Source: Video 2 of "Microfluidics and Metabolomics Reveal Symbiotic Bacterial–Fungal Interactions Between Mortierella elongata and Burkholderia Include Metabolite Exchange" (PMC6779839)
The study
The authors take a fungus (M. elongata strain AG77) and a bacterium (Burkholderia strain BT03), both associated with poplar roots, and use plate assays, liquid cultures, metabolomics and a custom microfluidic device to test whether and how each affects the other's growth.

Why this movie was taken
It illustrates how single hyphae are followed in the device. M. elongata from an agar plug in an inoculation port enters the growth chamber through narrow necks about 5 µm wide. The view is a single panel of transmitted-light-type microscopy, with no fluorescent marker described. The horizontal band is the channel (designed 100 µm wide, about 5 µm high); the marks below it are the etched ruler (device rulers have 50, 100 and 500 µm intervals). The medium and the fungus's endosymbiont status are not stated for this movie. The caption gives 60 min in total; the methods say one image per minute, which does not fit the 341 frames, so the frame interval is uncertain. No clock is printed.

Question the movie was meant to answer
How do individual hyphae behave in the chamber over time, and can their growth rate be measured against the ruler?

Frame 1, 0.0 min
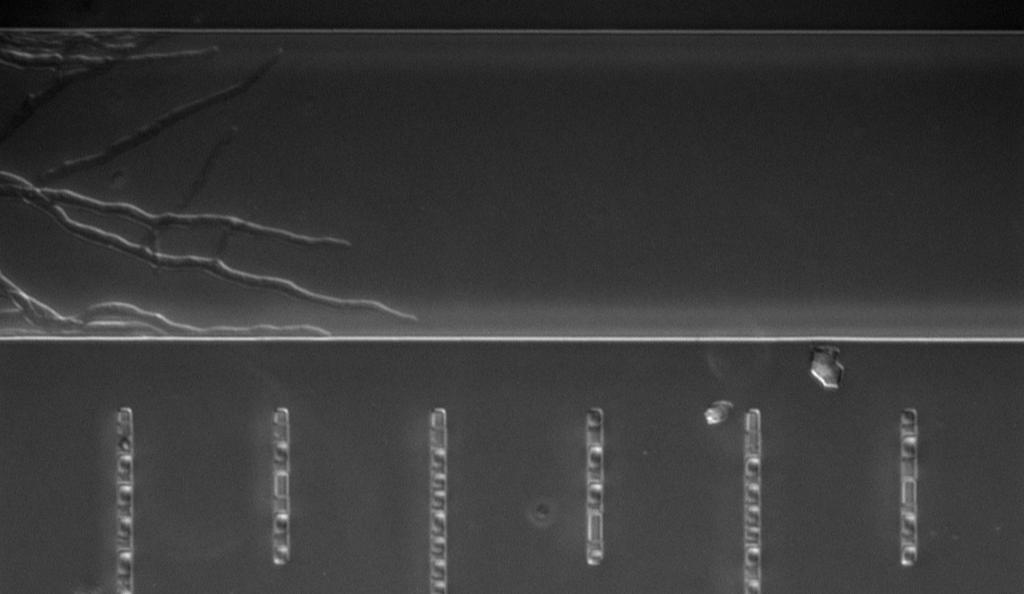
The filamentous fungus *Mortierella elongata* is colonising a shallow chamber, and each hypha is a walled tube that lengthens only at its tip. In fungi generally, turgor pushes on the soft apical wall while the cytoskeleton delivers vesicles carrying membrane and wall-building enzymes; the wall behind stiffens, so older segments stay in place. Hyphae in this lineage are largely coenocytic, so cytoplasm from the older mycelium can flow forward to feed the apices, and branches create new tips. The roughly 5 µm ceiling keeps the hyphae nearly in one plane, so tip advance can be read against the ruler, whose marks are about 50 µm apart judging by the 100 µm channel. The experiment asks how fast and in which directions individual tips extend.

At the start, the mycelium has sent several hyphae in from the inoculated side, and their tips lie at staggered distances, the foremost close to the lower wall. Two central hyphae run roughly parallel, with short side links between them that could be branches crossing or fusions. Others angle toward the upper wall or lie along the edges; their darker look probably reflects orientation-dependent contrast, not a different cell state. The chamber ahead is uncolonised, with no obvious bacteria. Whether the tips are growing cannot be judged yet.

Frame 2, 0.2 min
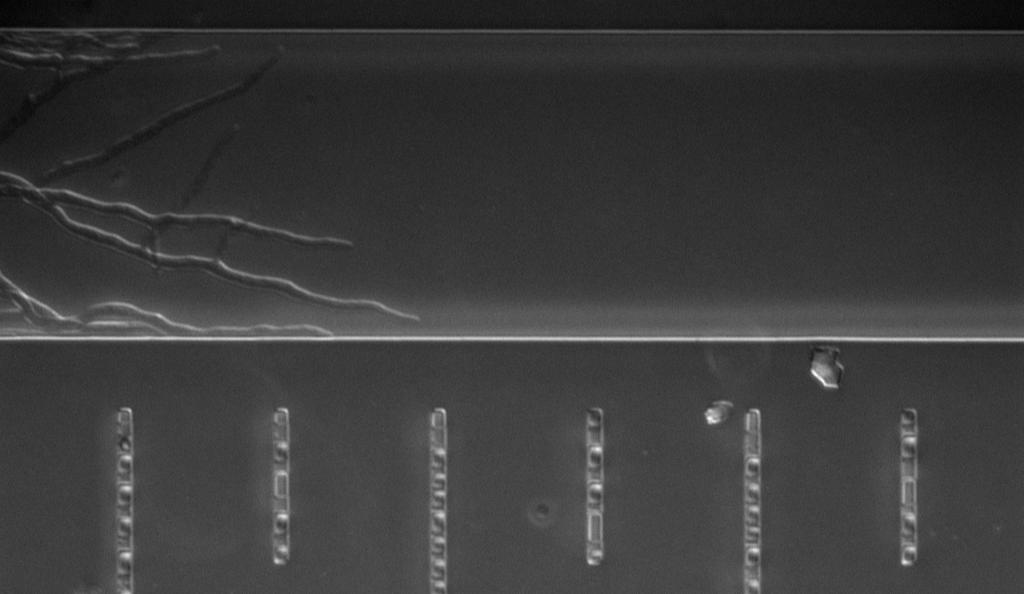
The foremost hyphae seem to be extending already, and only at their apices. The leading tip, its parallel neighbour and the hypha along the lower wall each sit a little under 1 µm further into the empty chamber, while the bends and side links behind them, like the ruler, have not moved. That pattern fits new wall being added at the tip, and argues against the whole mycelium being pushed or carried forward by flow.

The step is close to the limit of what can be measured, so it needs confirmation. If the frame timing holds, it would mean a few micrometres per minute; if frames were really taken once a minute, the rate would be several-fold lower. The similar advance of three tips would suit a shared supply of turgor and cytoplasm from the older mycelium, but this is a guess. No new branch is visible, and the hyphae angled toward the upper wall show no clear change.

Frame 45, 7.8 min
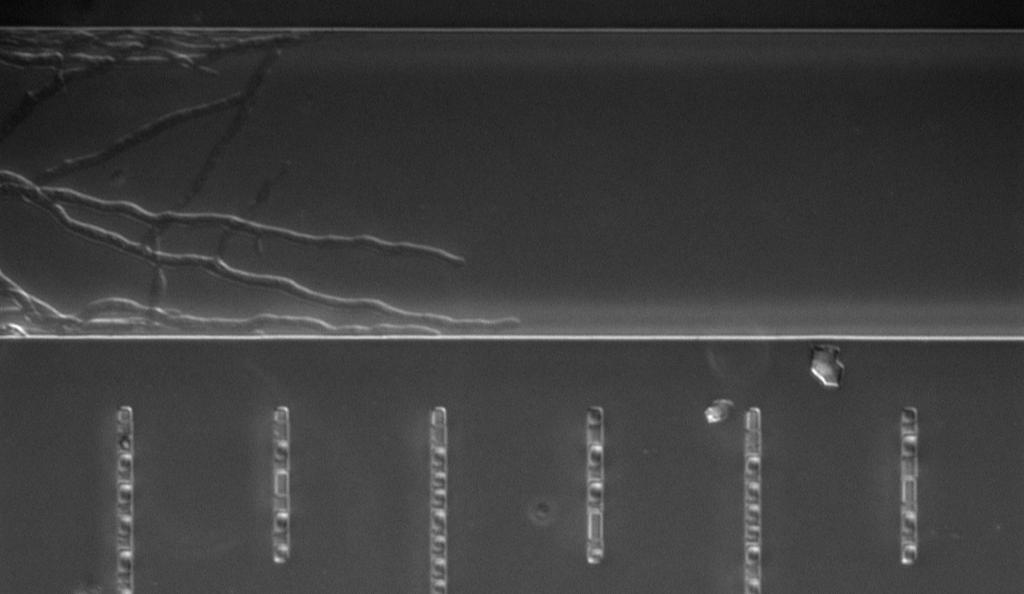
The mycelium is exploring by steady tip growth, confirming the earlier tentative reading. The two central hyphae and the lower-wall hypha each add about 33–36 µm at a near-constant pace while their older bends stay put. That is about 4.5 µm per minute if the timing holds, or about 0.8 at one frame per minute. Such similar rates suit ample supply from behind, though a shared limit is only a guess.

The leading hypha approaches the lower wall, then levels off a few micrometres short of it and keeps its pace. No contact is visible, so its apex seems to change direction by steering rather than by being blocked. In *Neurospora*, tips show no anticipatory change before touching a wall [PMC6613077], so the wall need not be the cue.

The hyphae are also branching. A lateral branch appears above the upper central hypha, a short spur forms below it, and an older branch lengthens until it meets the diagonal hypha near the upper wall. One side link now continues past the lower central hypha, which favours a branch crossing over fusion there. Along the upper wall, other tips advance too.

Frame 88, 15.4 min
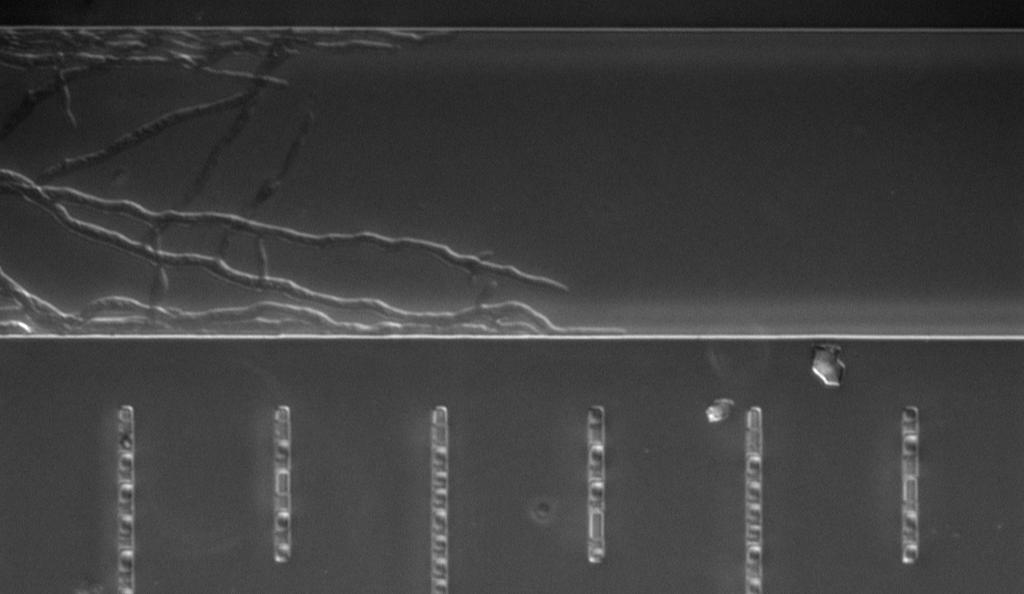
The mycelium keeps leading with its main tips while branching behind them fills in the space. The two central leaders add about 34–36 µm each, essentially the earlier pace, whereas the lateral branch above the upper one gains only about 17 µm. Young branches probably receive or handle fewer wall-building vesicles.

The leading hypha is now pushed out of line as well as growing. From about 9 min the segment behind its tip bows away from the lower wall, by about 5 µm in all. The bowing starts over a minute before the tip itself reaches the wall and slides along it, and just as two short hyphae, one probably the leader's own downward branch, grow into the gap beneath. Wedging by these turgid tips fits this order better than buckling behind a blocked apex, although later wall contact could add compression. The lower-wall hypha bows over another growing neighbour, so older segments there do not stay strictly in place, as earlier notes implied.

The spur below the upper hypha has reached the lower one. Nearer the tips, a new branch from the bowed segment grows toward the upper hypha, which is branching opposite it. Contact is visible for the spur, but fusion cannot be told from overlap.

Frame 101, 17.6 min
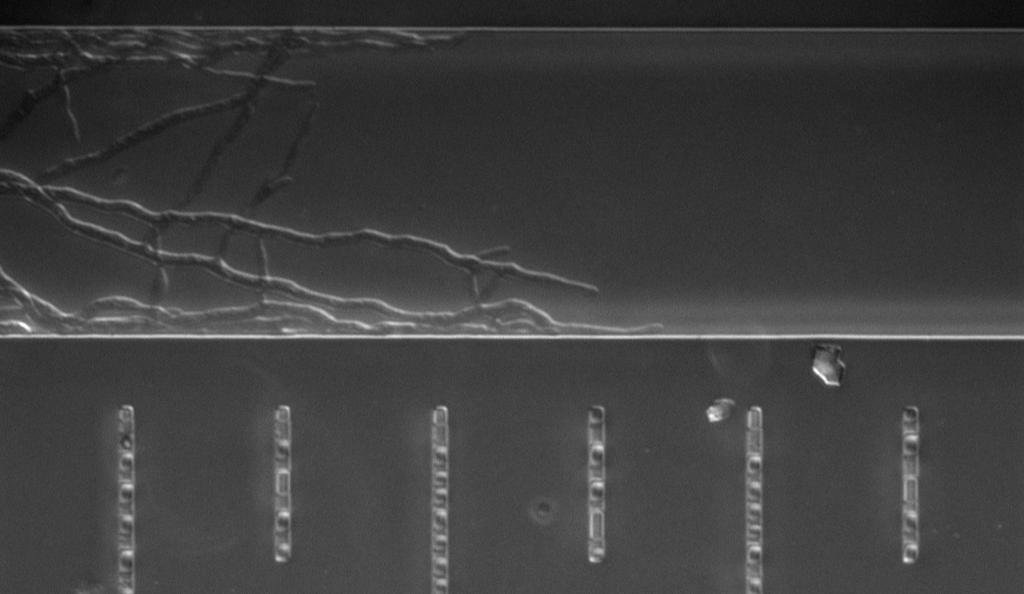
The mycelium keeps its main tips running at a steady pace while its branches knit the gap between them. The leading hypha adds about 11 µm and the upper central one about 10 µm, or 4.5–5 µm per minute if the timing holds. The leader's tip now angles slightly off the lower wall. The crest of the bow behind it rises less than 1 µm, but the foot of the bow lifts by about 1.5 µm as a neighbouring tip creeps into the gap below. Since the leader's own tip is free to advance, the neighbour's push explains this better than axial compression.

Near the front, opposing branches from the two central hyphae grow past each other instead of meeting tip to tip, and each reaches the other's parent hypha. Further back, the spur that had reached the lower central hypha carries on beyond it to the lower-wall hypha, so that earlier contact was probably a crossing rather than fusion.

New side branches also lengthen, one on the upper hypha and one near the base of the slower lateral branch. That lateral gains only about 4–5 µm, so the young-branch lag persists.

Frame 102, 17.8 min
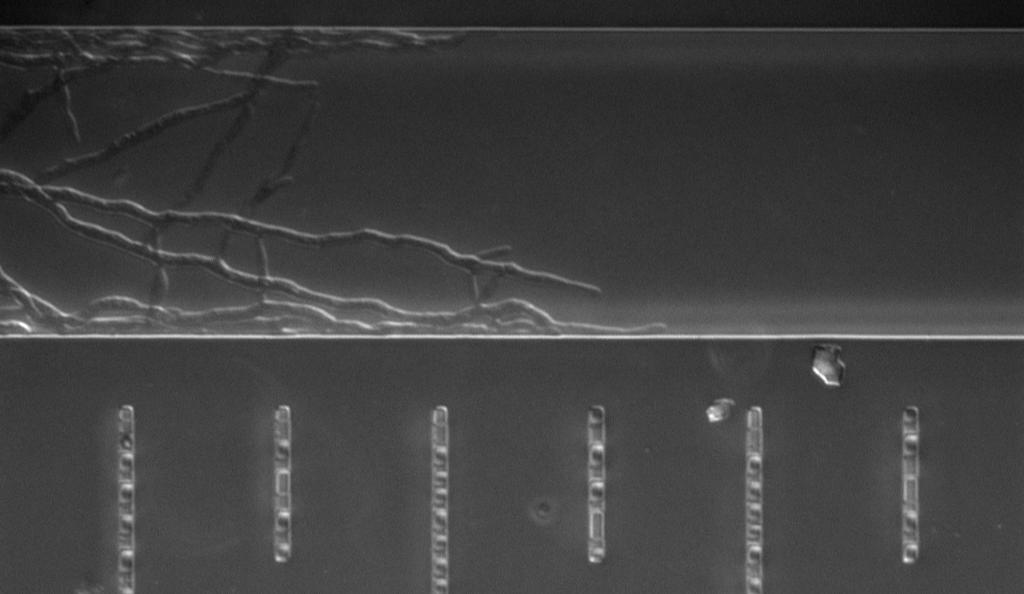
The mycelium simply continues its tip growth in this short interval, and nothing new starts. The leading hypha, now just off the lower wall, and the upper central hypha each gain roughly 1 µm. The free-ended hypha below the upper-wall bundle advances by a similar amount. These steps are near the limit of measurement, but they match the pace seen over longer intervals, so there is no sign of a pause or surge.

Behind the apices, the bow in the leading hypha, the crossing branches and the hyphae along the lower wall show no clear movement. This fits extension confined to soft apical wall, with the stiffened tube behind acting as a support. It does not show that the leader has stopped lifting, because the slow rise of the bow's foot would be too small to see in so short a time. The short side branches do not measurably lengthen either, but with their slower growth this interval is too brief to show they have stopped.

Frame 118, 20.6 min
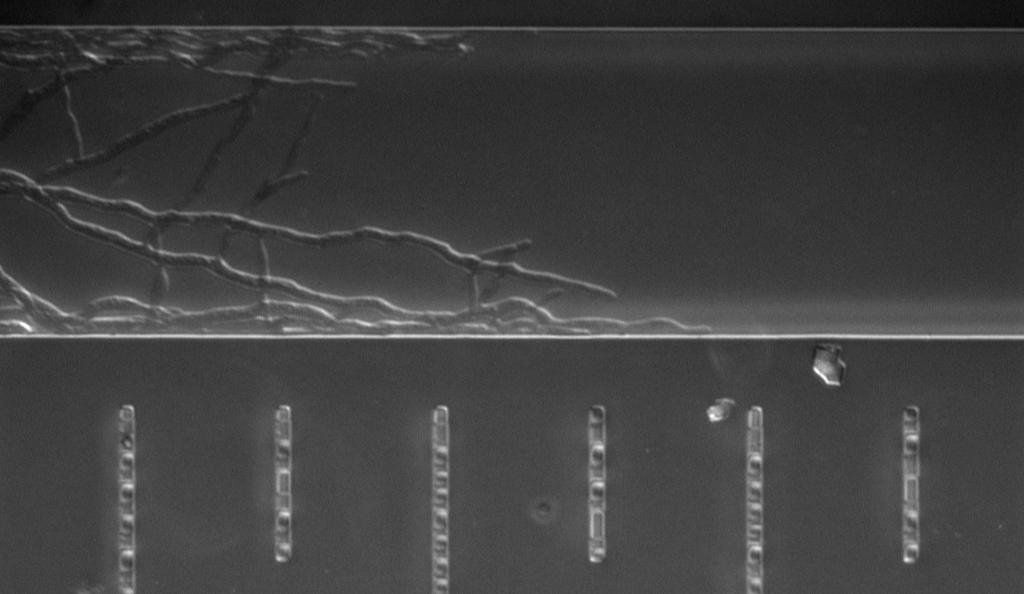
The mycelium's main tips are no longer in step. The upper central hypha keeps its usual pace until about 18.7 min, then nearly stalls, adding only about 1.5 µm in the next two minutes. The leader gains about 14 µm (5 µm per minute if the timing holds), and the free hypha below the upper-wall bundle about 12 µm. A branch behind the stalled apex still grows about 7 µm. A general loss of turgor is therefore unlikely; more probably vesicle delivery or wall softening has faltered at that one apex, which touches no visible obstacle. Whether it recovers remains to be seen.

The leader turns back to the lower wall, and the stretch between the old bow and its tip lifts by about 2–3 µm into new low arches. The lifting begins while the tip is still clear of the wall and follows a neighbour's tip growing in beneath. Wedging by that neighbour is therefore at least as likely as axial compression from renewed wall contact.

A short new branch becomes visible above the older bow from about 19.2 min. Near the inoculated side, the descending branch reaches the diagonal hypha, but fusion cannot be judged.

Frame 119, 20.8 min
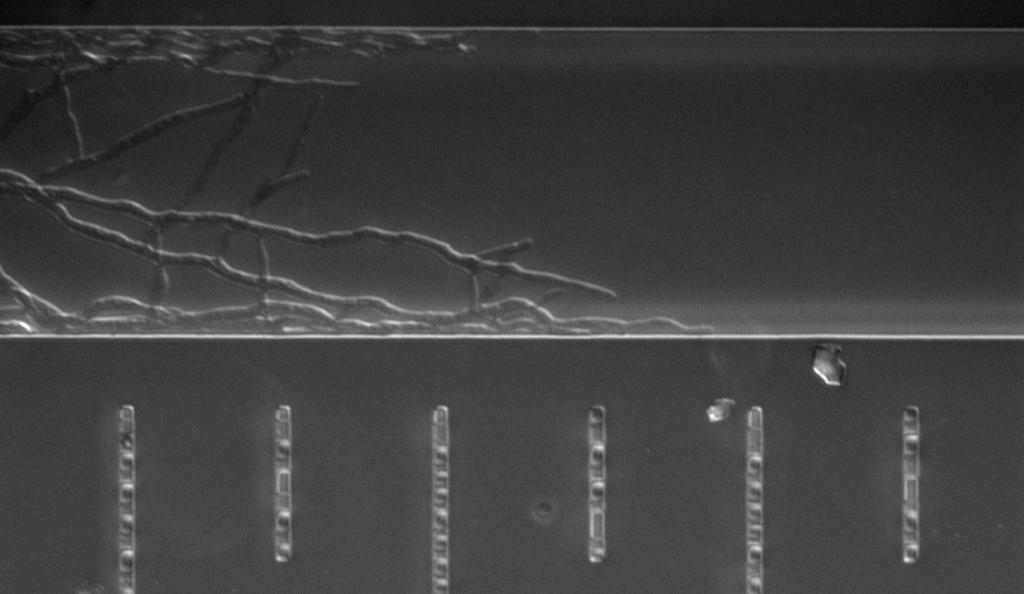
The upper central hypha is still stalled while other parts of the mycelium keep growing. Its apex shows no measurable gain in this short interval, whereas the leader, sliding along the lower wall, and the free hypha below the upper-wall bundle each add about 1 µm, close to their earlier pace. The branch behind the stalled apex appears to gain at most about half a micrometre, too little to measure securely.

One interval this brief would not show a stall by itself, but it extends the near-stop of the previous two minutes and gives no sign of recovery. With distant tips still extending, a fault local to that apex remains more likely than a general loss of turgor, although its cause cannot be seen here.

Behind the tips, the leader's new arch, the older bow and the crossing branches between the central and lower-wall hyphae hold their positions, so any further buckling is too slow to detect over this interval.

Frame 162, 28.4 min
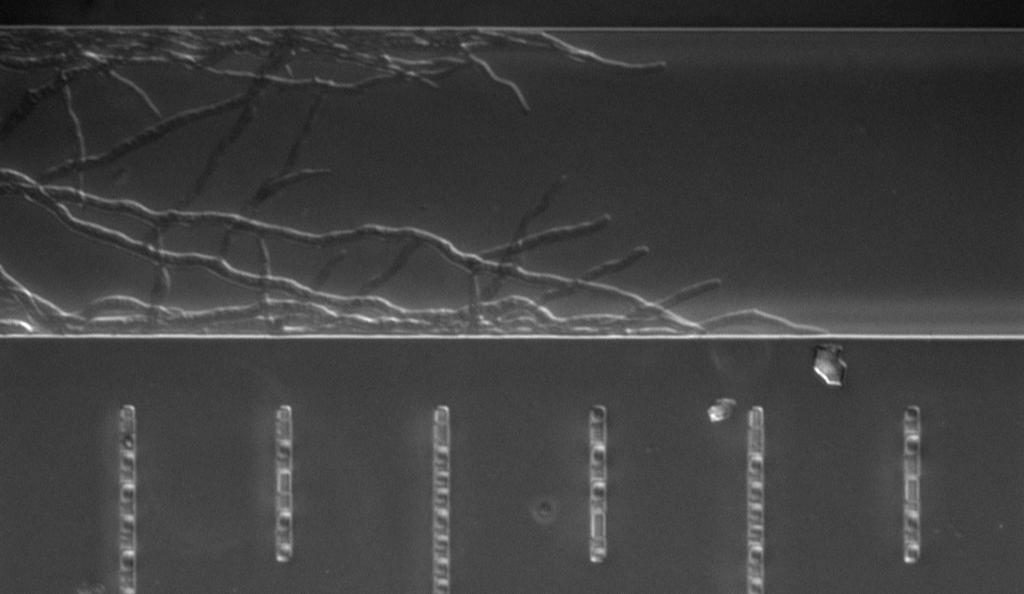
The stalled upper central hypha recovers, so its pause was temporary. Its apex creeps until about 22 min, then regains nearly 5 µm per minute if the timing holds, suggesting that local vesicle supply or wall loosening was restored. It then reaches the leader beside the lower wall, where its tip cannot be followed securely. The leader keeps pace, adding about 37 µm, while a larger arch rises behind its tip; axial compression is likely, though the arriving neighbour could also help lift it.

Branches now expand the front. One from the older bow crosses the upper hypha and gains about 30 µm, while another emerges beyond that hypha, favouring crossing over fusion. The older slow lateral stops by about 22 min with its tip just short of the free hypha above it, and the short branch at its base gains only about 7–8 µm, so the earlier idea that young branches generally lag needs correcting: local supply or apex state probably matters more.

At the upper wall, one hypha advances about 40 µm and veers into the open chamber, joined by another turning inward. New branches also bridge the central hyphae further back.

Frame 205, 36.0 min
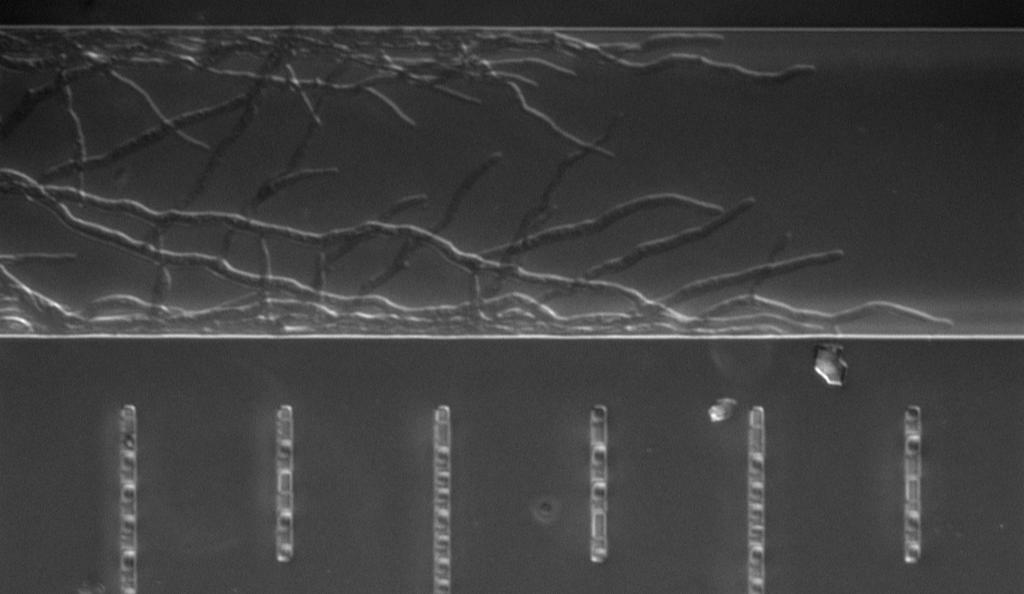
The mycelium is broadening its front, because several branches now extend as fast as the leaders. The three branches fanning into the open chamber each add about 37–40 µm, like the leader's 40 µm (roughly 5 µm per minute if the timing holds), and the foremost upper-wall hypha gains nearly 50 µm. The short branch at the base of the stopped lateral gains only about 2 µm, so growth is probably set by each apex's local supply rather than by branch age.

The leader has also branched from the crest of its arch, visible by 29.6 min. Bending may favour branching there, but one case cannot show it. That branch crosses its neighbour and continues. Likewise, a descending upper-wall hypha meets an ascending branch near 33.5 min and both grow past, favouring crossing over fusion.

The uppermost branch of the fan curves down after 33.5 min until its tip reaches its neighbour; the cue is unknown. The leader's arch rises about 4 µm more by 31 min, continuing even after its tip leaves the wall, while the upper central hypha grows on beneath. A neighbour's push therefore probably contributes. The leader's newest bend follows its tip leaving the wall and returning toward it, so steering can also make such arches. The central gap fills with further branches.

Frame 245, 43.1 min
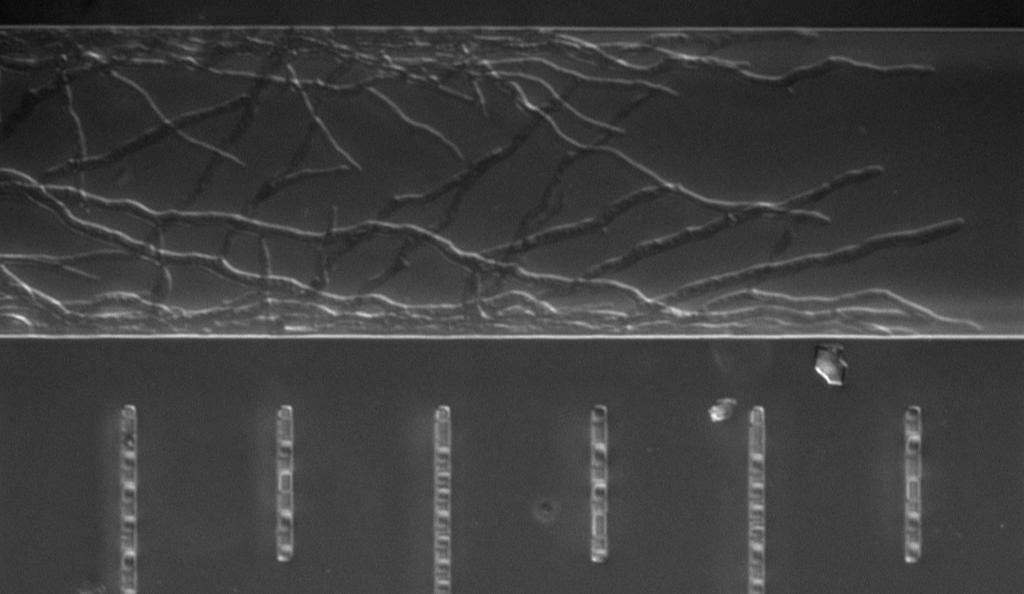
The long-time leader falters close to the lower wall while the mycelium moves its advance to branches. Its apex gains only 1–2 µm by 39.5 min, then creeps, for about 8 µm in total. It stops a little clear of the line it follows when sliding on the wall, so a wall block is not clear; a local fault at the apex is equally possible. Behind it, the hypha lifts about 3 µm where a neighbour's branch pushes off the wall and rises with it, which favours wedging over compression. The two lower fan branches each gain about 40 µm and the foremost upper-wall hypha about 38 µm, so a mycelium-wide loss of turgor is unlikely. The lowest fan branch almost draws level with the leader.

The uppermost fan branch, already touching its neighbour, pushes it about 3 µm aside by 37 min and tilts that neighbour's tip downward, showing the force of a growing apex. It emerges beyond the neighbour at about 39.5 min, favouring crossing over fusion, and the neighbour angles upward again.

A hypha descending from the upper wall reaches the uppermost fan branch by about 42 min, and further back other ascending and descending branches meet. They physically link the two sides of the mycelium, but fusion or cytoplasmic exchange cannot be judged.

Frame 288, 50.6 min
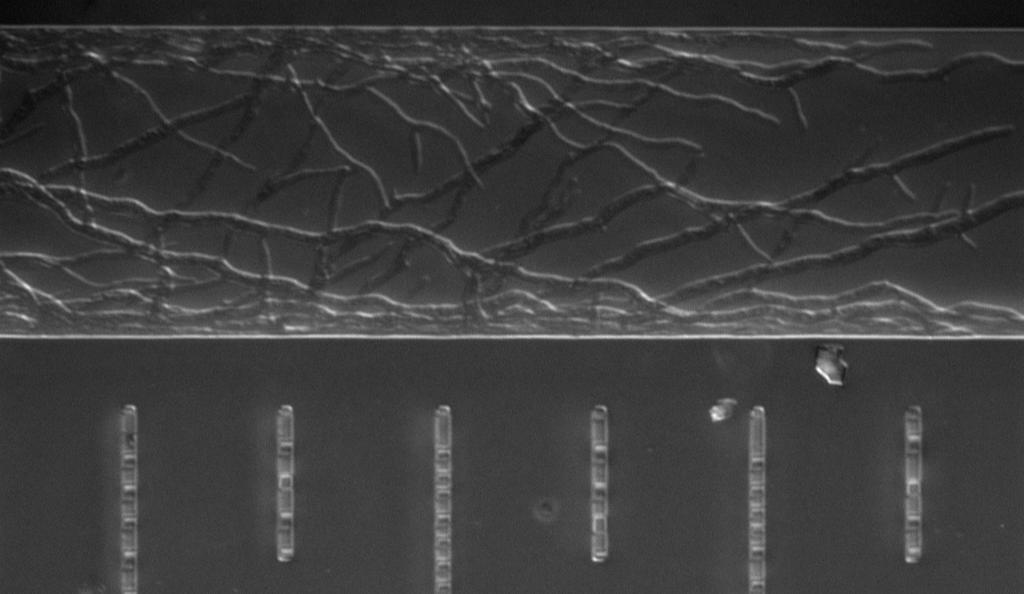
The mycelium's front runs beyond the view while its leading hyphae fill in behind with new branches. The long-time leader has recovered: its apex slides along the lower wall at about 4.5–5 µm per minute, if the timing holds, until it leaves the field. The arch behind it still lifts by about 2–3 µm, mainly on its forward limb, as neighbouring hyphae push in and emerge beside it. Since the apex is advancing freely, their push explains this better than compression behind a blocked tip. The foremost upper-wall hypha and lowest fan branch also exit, while the middle fan branch gains about 44 µm.

New lateral apices appear on both fan branches, the first ones roughly 25 µm behind the tips. A zone just behind the apex may be accumulating enough vesicles to start new growth sites, but this cannot be seen here. One spur from the central crossing reaches the lowest fan branch, and the uppermost fan branch levels off and turns up alongside it. The hypha descending from the upper wall follows close beneath the uppermost fan branch. Whether any of these fuses cannot be judged. Further back, the short branch on the stopped lateral no longer gains and one descending hypha adds only about 4 µm, so the uneven growth between apices persists.

